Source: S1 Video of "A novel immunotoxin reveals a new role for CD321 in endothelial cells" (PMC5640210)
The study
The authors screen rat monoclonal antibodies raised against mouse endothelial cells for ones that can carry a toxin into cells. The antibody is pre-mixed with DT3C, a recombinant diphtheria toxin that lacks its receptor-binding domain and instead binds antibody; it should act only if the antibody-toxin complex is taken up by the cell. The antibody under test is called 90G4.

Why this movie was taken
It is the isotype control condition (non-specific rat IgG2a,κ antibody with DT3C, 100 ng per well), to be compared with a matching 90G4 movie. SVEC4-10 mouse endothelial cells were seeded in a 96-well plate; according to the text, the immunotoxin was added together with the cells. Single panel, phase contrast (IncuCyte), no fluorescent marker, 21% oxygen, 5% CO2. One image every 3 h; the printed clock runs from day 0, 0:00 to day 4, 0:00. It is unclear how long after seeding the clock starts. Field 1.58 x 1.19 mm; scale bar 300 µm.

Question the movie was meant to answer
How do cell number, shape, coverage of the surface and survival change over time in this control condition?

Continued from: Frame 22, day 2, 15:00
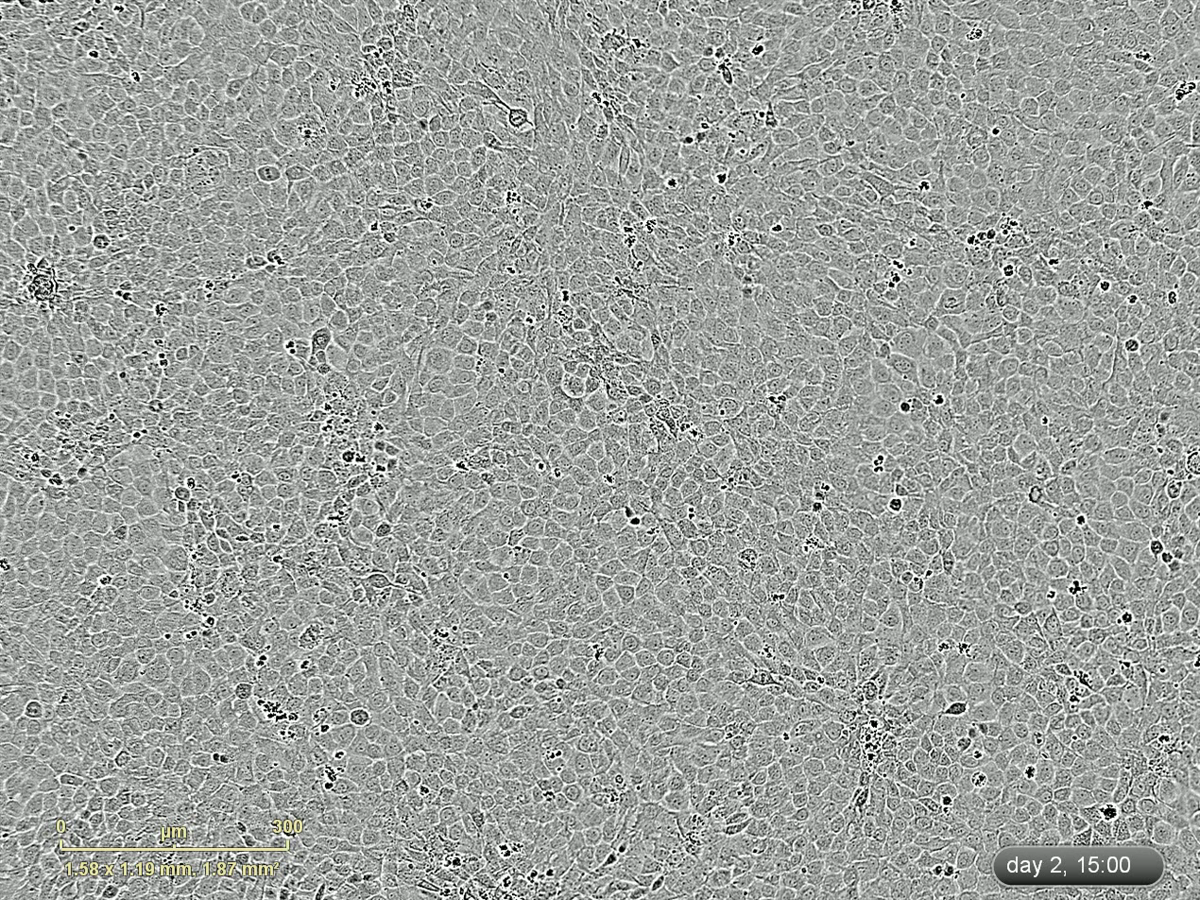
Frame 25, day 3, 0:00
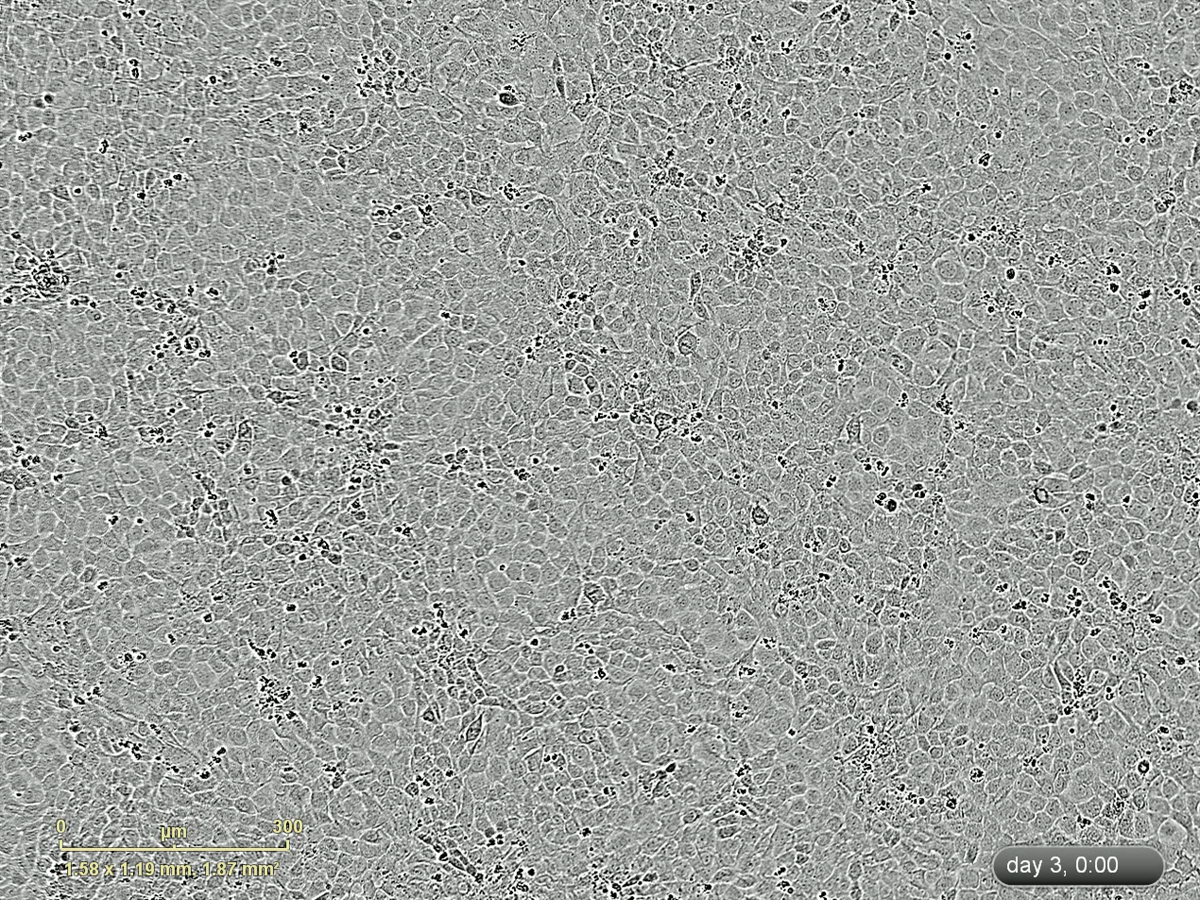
The endothelial sheet still covers the whole surface, but death has become more widespread and no clear net growth remains visible. Dense, beaded bodies increase gradually and appear in many more places by 0:00, mostly along narrow seams of compact or spindle cells. They resemble apoptotic fragments, although piled-up living cells could add to the dark texture. Left of centre, the scattered debris gathers into a chain by 21:00, then spreads into several clusters by 0:00, so the sheet beneath probably keeps moving it. Two cells there are smooth and round at 18:00; small dense bodies lie nearby at 21:00, then disappear. Death fits if these are the same cells, though mitosis is not excluded.

Between the seams, polygonal cells keep clear nucleoli and shared borders; some look broad, as if spreading to replace lost neighbours. Nothing tears or retracts, unlike wholesale protein-synthesis arrest. Crowding and worn-out medium probably explain the patchy losses, but slow non-specific toxin uptake remains possible.

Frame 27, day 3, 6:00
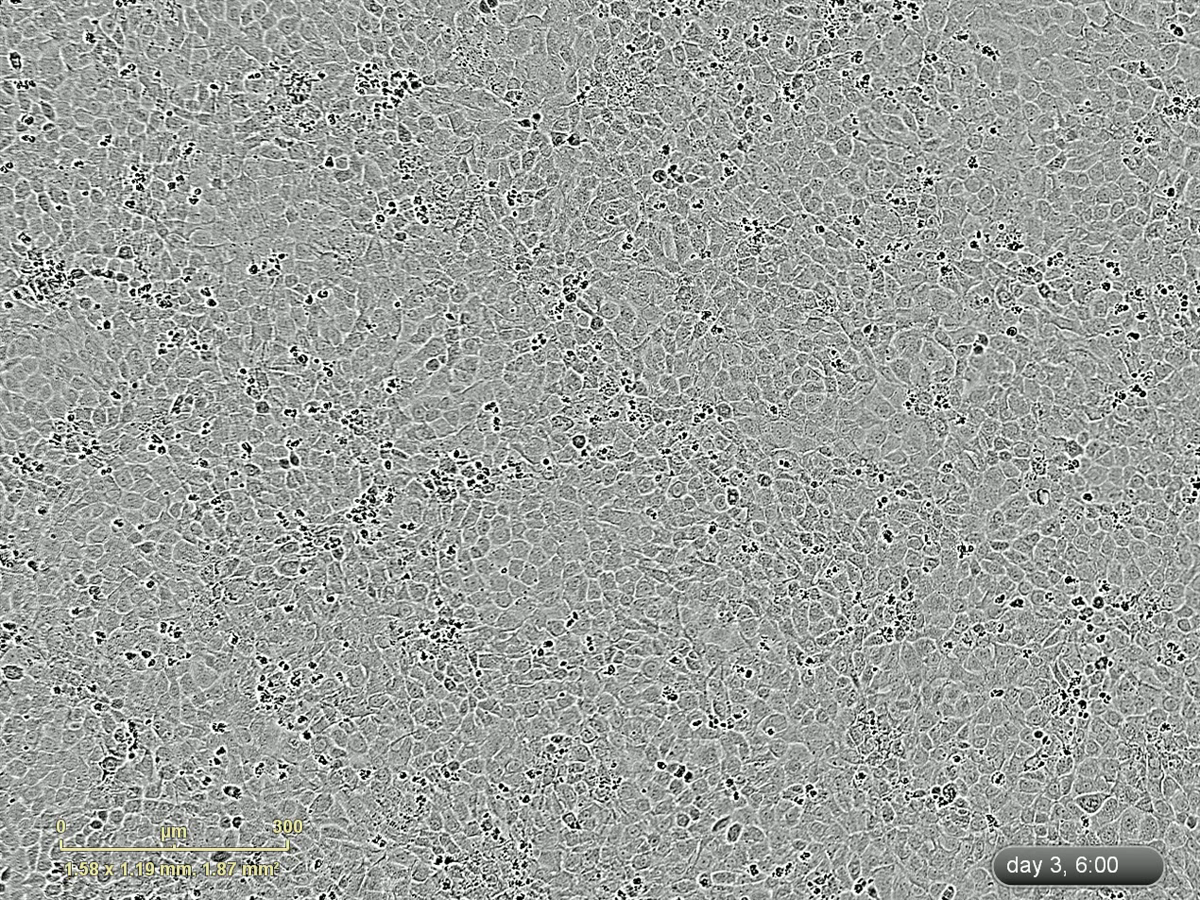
The endothelial sheet remains closed, but dying cells and their remnants are now building up quickly while cell packing shows no clear further gain. Dense bodies become roughly a third to a half more numerous in 6 h, and by 6:00 new beaded clusters have appeared near the upper left and lower left, so death is probably speeding up or clearance falling behind. Left of centre, scattered fragments form an elongated band at 3:00 and tighter clumps by 6:00, which suggests that movement of the sheet or of the medium gathers debris as well as new deaths adding to it. Another cluster further down stays in place through all three frames but broadens, as it would if fragments stick to living cells or more cells die there.

Smooth, round cells scattered across the field could be dividing or dying. Around the clusters, polygonal cells keep their nucleoli and shared borders, and none retract. They evidently still maintain junctions and cover losses, so these patchy deaths fit crowding and depleted medium better than general toxin entry, although without a toxin-free well a small non-specific contribution cannot be excluded.

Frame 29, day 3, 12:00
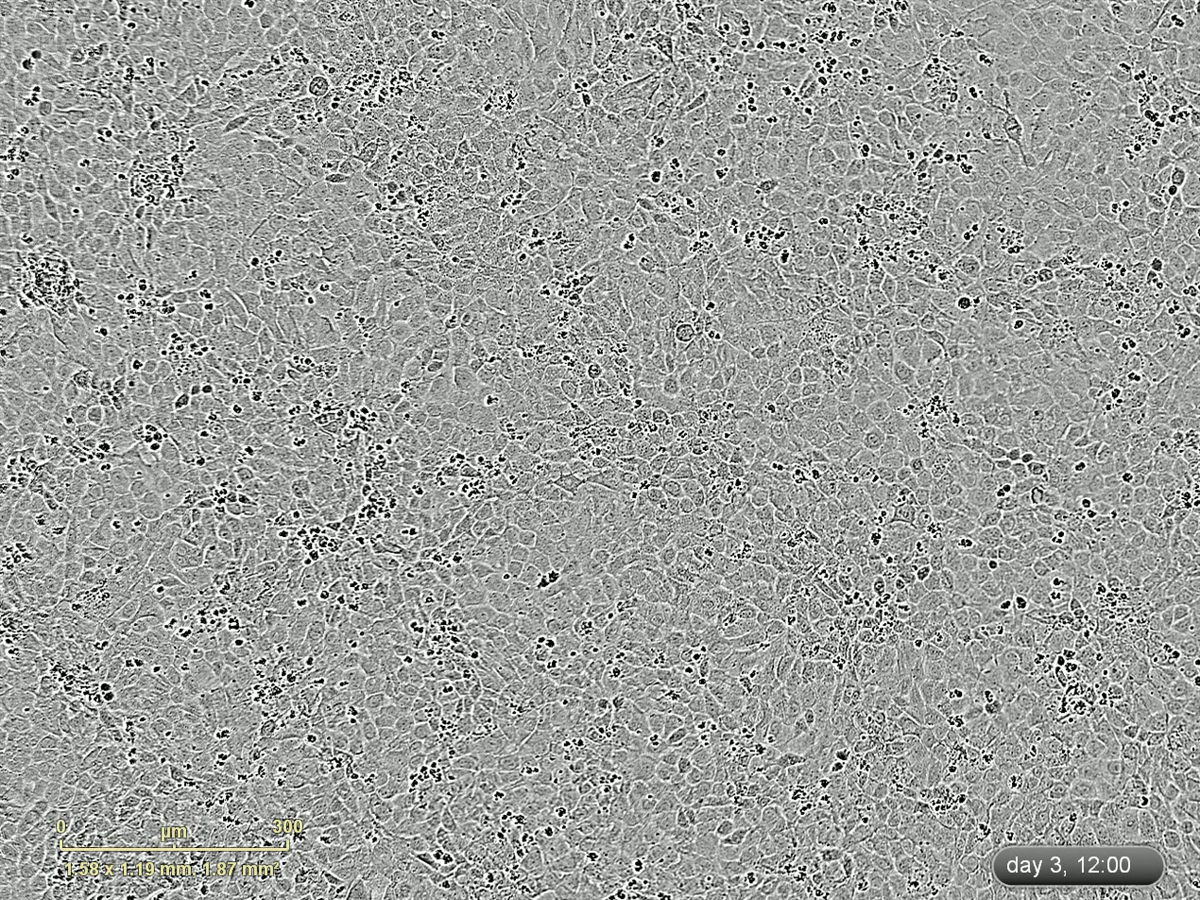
The endothelial sheet stays closed and shows no clear net growth, while the remnants of dead cells are gathered into tighter groups and their number rises only slightly. At the left edge, a cluster that trailed a line of dense bodies at 6:00 is compact and rounded by 12:00. In the lower left, scattered fragments gather by 9:00 and tighten further, whereas a nearby ring of coarse bodies becomes a looser, finer-grained patch. Sheet movement and adhesion between fragments probably drive the gathering. The finer grain could reflect breakdown or engulfment by neighbours, since endothelial cells elsewhere can ingest apoptotic bodies, but phase contrast cannot show this.

The living cells are still active, and some are probably still dividing: near the upper right at 12:00, a cell with a swollen, dark-rimmed body carries a bar across its middle like a metaphase plate, and its long, thin processes could be retraction fibres. It is not recognisable there at 9:00, as expected if it has only just rounded up. A few other large round cells with internal structure could be mitotic, swollen or dying. Polygonal cells keep nucleoli and shared borders around the debris, so losses remain patchy, and general toxin action still looks unlikely.

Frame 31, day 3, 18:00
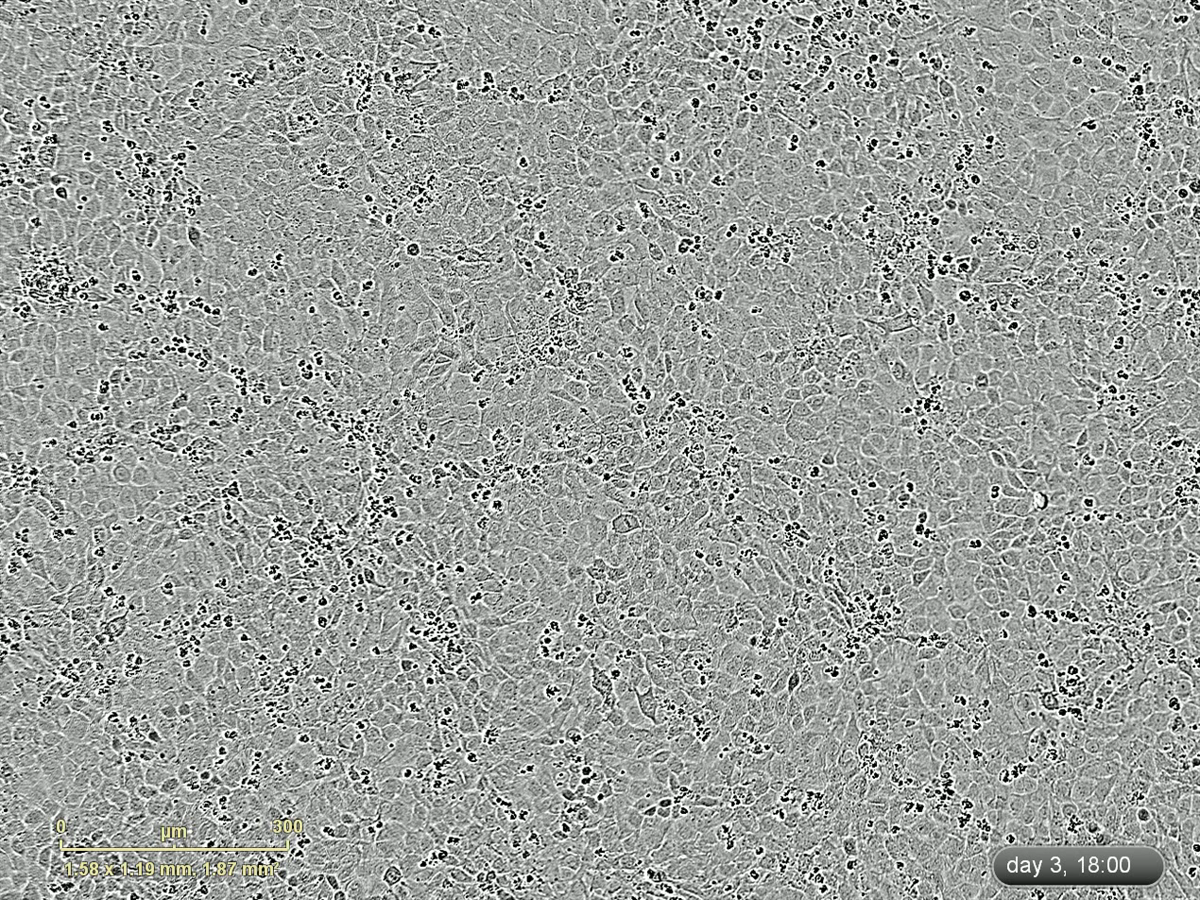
The endothelial sheet remains closed with no clear net growth, while remnants of dead cells are redistributed across it. In the lower left, a group that was compact at 12:00 stretches into a band by 15:00 and breaks into looser clusters by 18:00, and a fragment patch above it broadens. The gathering described in my last note is therefore reversible, as expected if fragments cling loosely to moving cells or shift with the medium. The left-edge cluster hardly moves, so some debris is held more firmly; it has grown around a wrinkled, ring-like body already present on day 0, which drifted with the sheet at first and then stayed put from about day 1, 6:00.

New deaths evidently add to the load, as dense bodies become perhaps a quarter to a third more numerous in 6 h. A clump of large, rounded bodies right of centre at 15:00 is gone by 18:00, perhaps because it detached.

Division probably continues alongside. At 18:00 a clear, dark-rimmed oval cell right of centre carries a bar across it, very like a metaphase plate; it is not there at 15:00. Two adjoining broad cells near the left edge show prominent round nuclei and could be daughters, though no complete division is resolved. Living polygonal cells still keep nucleoli and shared borders and losses open no holes, so general toxin action remains unlikely.

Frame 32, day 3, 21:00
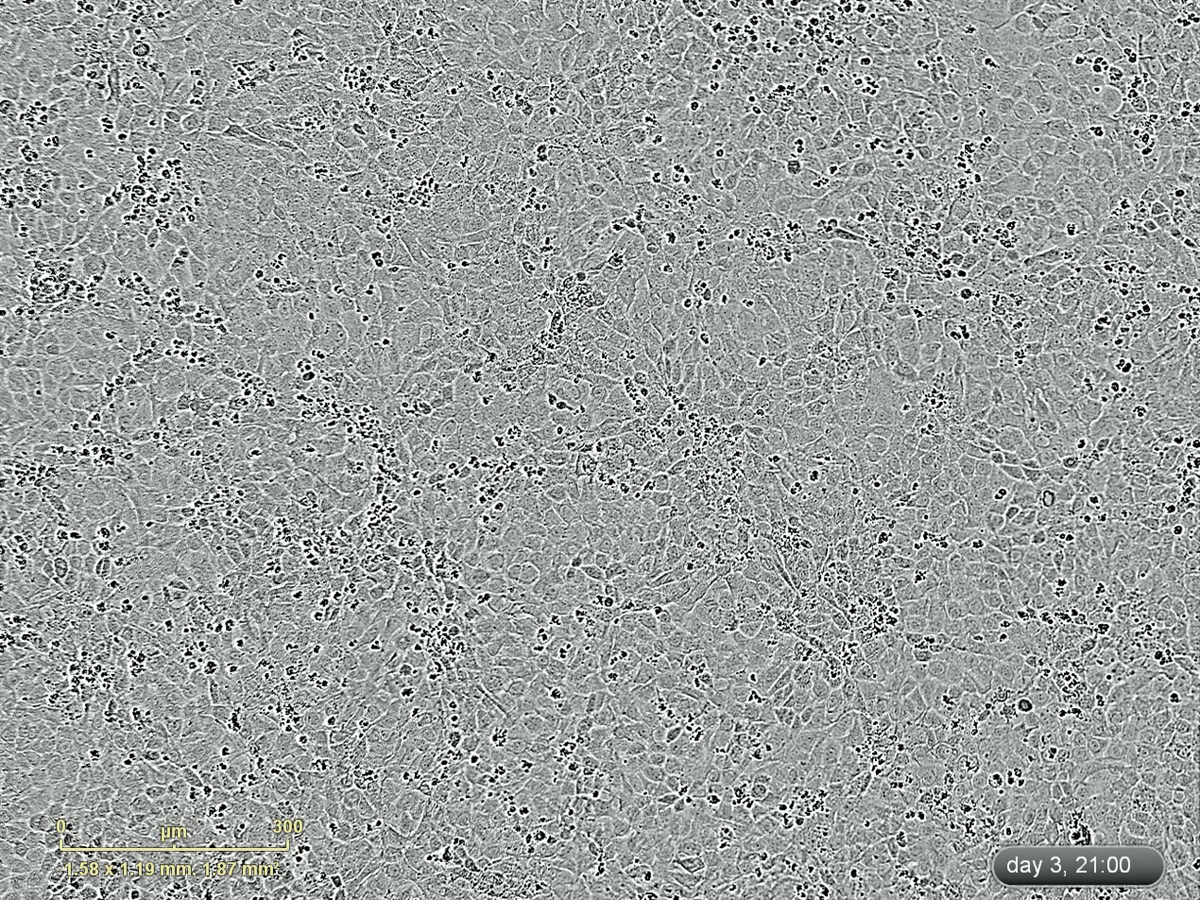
The endothelial sheet stays closed and keeps reshuffling its dead-cell remnants, with no clear change in their overall load or in net growth. In the lower left, the loose band of fragments draws back into a compact, rounded cluster by 21:00, while groups higher up thin out or spread and the curved chain to their right becomes more continuous. This again fits fragments carried by moving cells, with some clearance or new death mixed in.

Individual cells change faster than the sheet does. Several dark-rimmed oval or round cells stand out in new places, and outlined or spindle-shaped cells that were prominent in the lower centre at 18:00 are no longer recognisable. They may have flattened, moved, divided or detached. The two broad cells with round nuclei also cannot be followed, so they give no further evidence of division.

Polygonal cells keep nucleoli and shared borders beside the debris, so losses remain patchy and covered, still unlike general arrest of protein synthesis.

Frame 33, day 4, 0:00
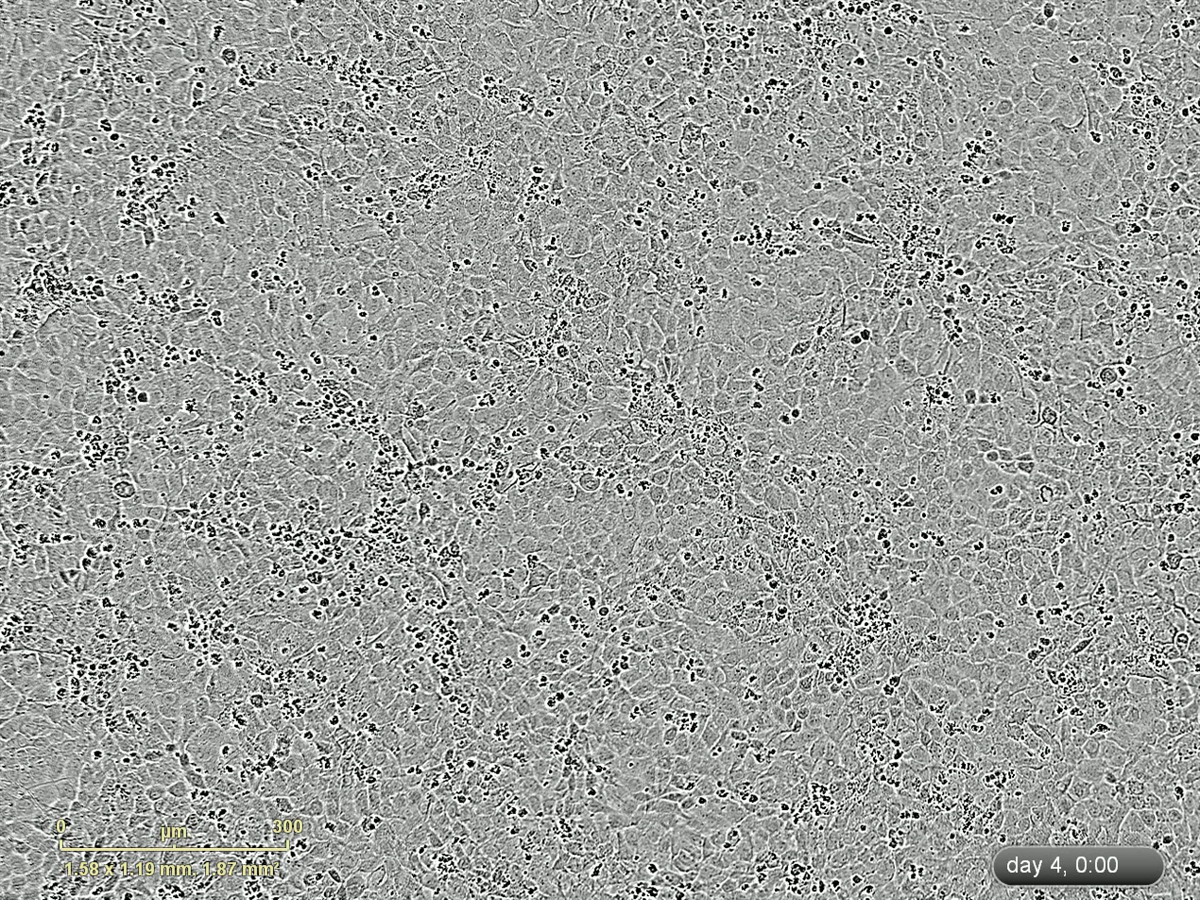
The endothelial sheet ends the movie closed and alive, still shuffling dead-cell remnants, whose number edges up again without clear net growth. In the lower left, scattered bodies gather into a new compact cluster while the neighbouring one loosens slightly. The group beside the curved chain condenses into a band that meets it, and the fragments below the chain stretch into a line. Cell movement probably carries this debris, with new death outpacing clearance. The dark-rimmed oval cells near the left edge are no longer recognisable, and a large round cell with internal structure stands out above their position; mitosis, swelling and death all remain possible.

Over four days, these cells spread, reached confluence at about day 1, packed further until about day 2, then held a closed sheet while remnants mounted, more than doubling over the last 24 h. The sheet never retracted, which argues against the isotype complex delivering enough toxin to halt protein synthesis generally. The rising late losses probably reflect crowding and depleted medium, although slight, slow non-specific uptake cannot be excluded; the matching 90G4 movie must show whether targeting changes this course.

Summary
SVEC4-10 endothelial cells attach, spread, migrate and probably divide to form a sheet. DT3C should stop their protein synthesis only if its antibody carries it inside, and the isotype IgG should offer no specific route. At day 0, 0:00 the cells form separate cobblestone islands, with large spindle-shaped cells and many compact ones between them, at least some of which are late spreaders. By 18:00 the islands have merged around small left-hand openings and a larger lower-right one; the left openings close by day 1, 0:00, the sheet is almost complete by 3:00, and no lasting opening is seen after about 6:00. The cells then pack into smaller polygons until about day 2, 3:00, probably through division, since SV40 large T antigen weakens cell-cycle brakes. Granular and dense bodies, probably mostly apoptotic remnants, build up by day 2, 15:00 and are widespread by day 3, 0:00. They then more than double by day 4, 0:00, while being repeatedly redistributed over a sheet that stays closed and still contains probable mitoses.

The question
The movie answers this partly. Coverage is clear: patchy at day 0, 0:00, nearly complete by day 1, 3:00, and retained to day 4, 0:00. Shape changes from mixed compact, spread and spindle cells to mainly tight polygons, with spindle bundles. Cell number roughly doubles by day 2, 3:00 in sampled patches, a rough count, then shows no clear net growth; metaphase-like cells at day 3, 12:00 and 18:00 suggest that division continues against growing loss, though no complete division is resolved. Most of the sheet appears to survive, although remnants rise three- to fourfold from day 2, 15:00 to day 4, 0:00. In the matching 90G4 movie most cells are rounded or fragmented by day 0, 15:00 and no sheet ever forms; sparse, mainly spindle or stellate cells remain on day 4. That contrast supports antibody-dependent killing, although the 90G4 field is already sparser at clock zero. Without a viability marker or toxin-free well, death rate and slight non-specific toxicity here cannot be measured.

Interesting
1. Remnants gather in seams and clusters, which tighten and loosen between day 3, 6:00 and day 4, 0:00. Moving cells probably carry them, or deaths are concentrated locally. Redistribution is fairly certain, its cause is not. Nuclear tracking with a caspase reporter, with and without gentle washing, would separate transport from new death.

2. Packing continues after confluence, then stalls as remnants multiply, while some cells still seem to enter mitosis. Crowding may trigger extrusion, medium may run out, or slow toxin uptake may add; confidence is moderate. Varying seeding density and refreshing medium, with EdU and caspase labelling and a toxin-free control, would separate these.

3. A wrinkled, ring-like body near the left edge is present from day 0, 0:00, drifts with the sheet, then holds almost the same place from about day 1, 6:00 while debris collects around it from day 2. It may be an inert remnant anchored to the substrate, or debris held by engulfing neighbours. The persistence is fairly certain, the mechanism a guess. Confocal imaging with membrane and phagosome markers could show whether the fragments lie inside living cells.

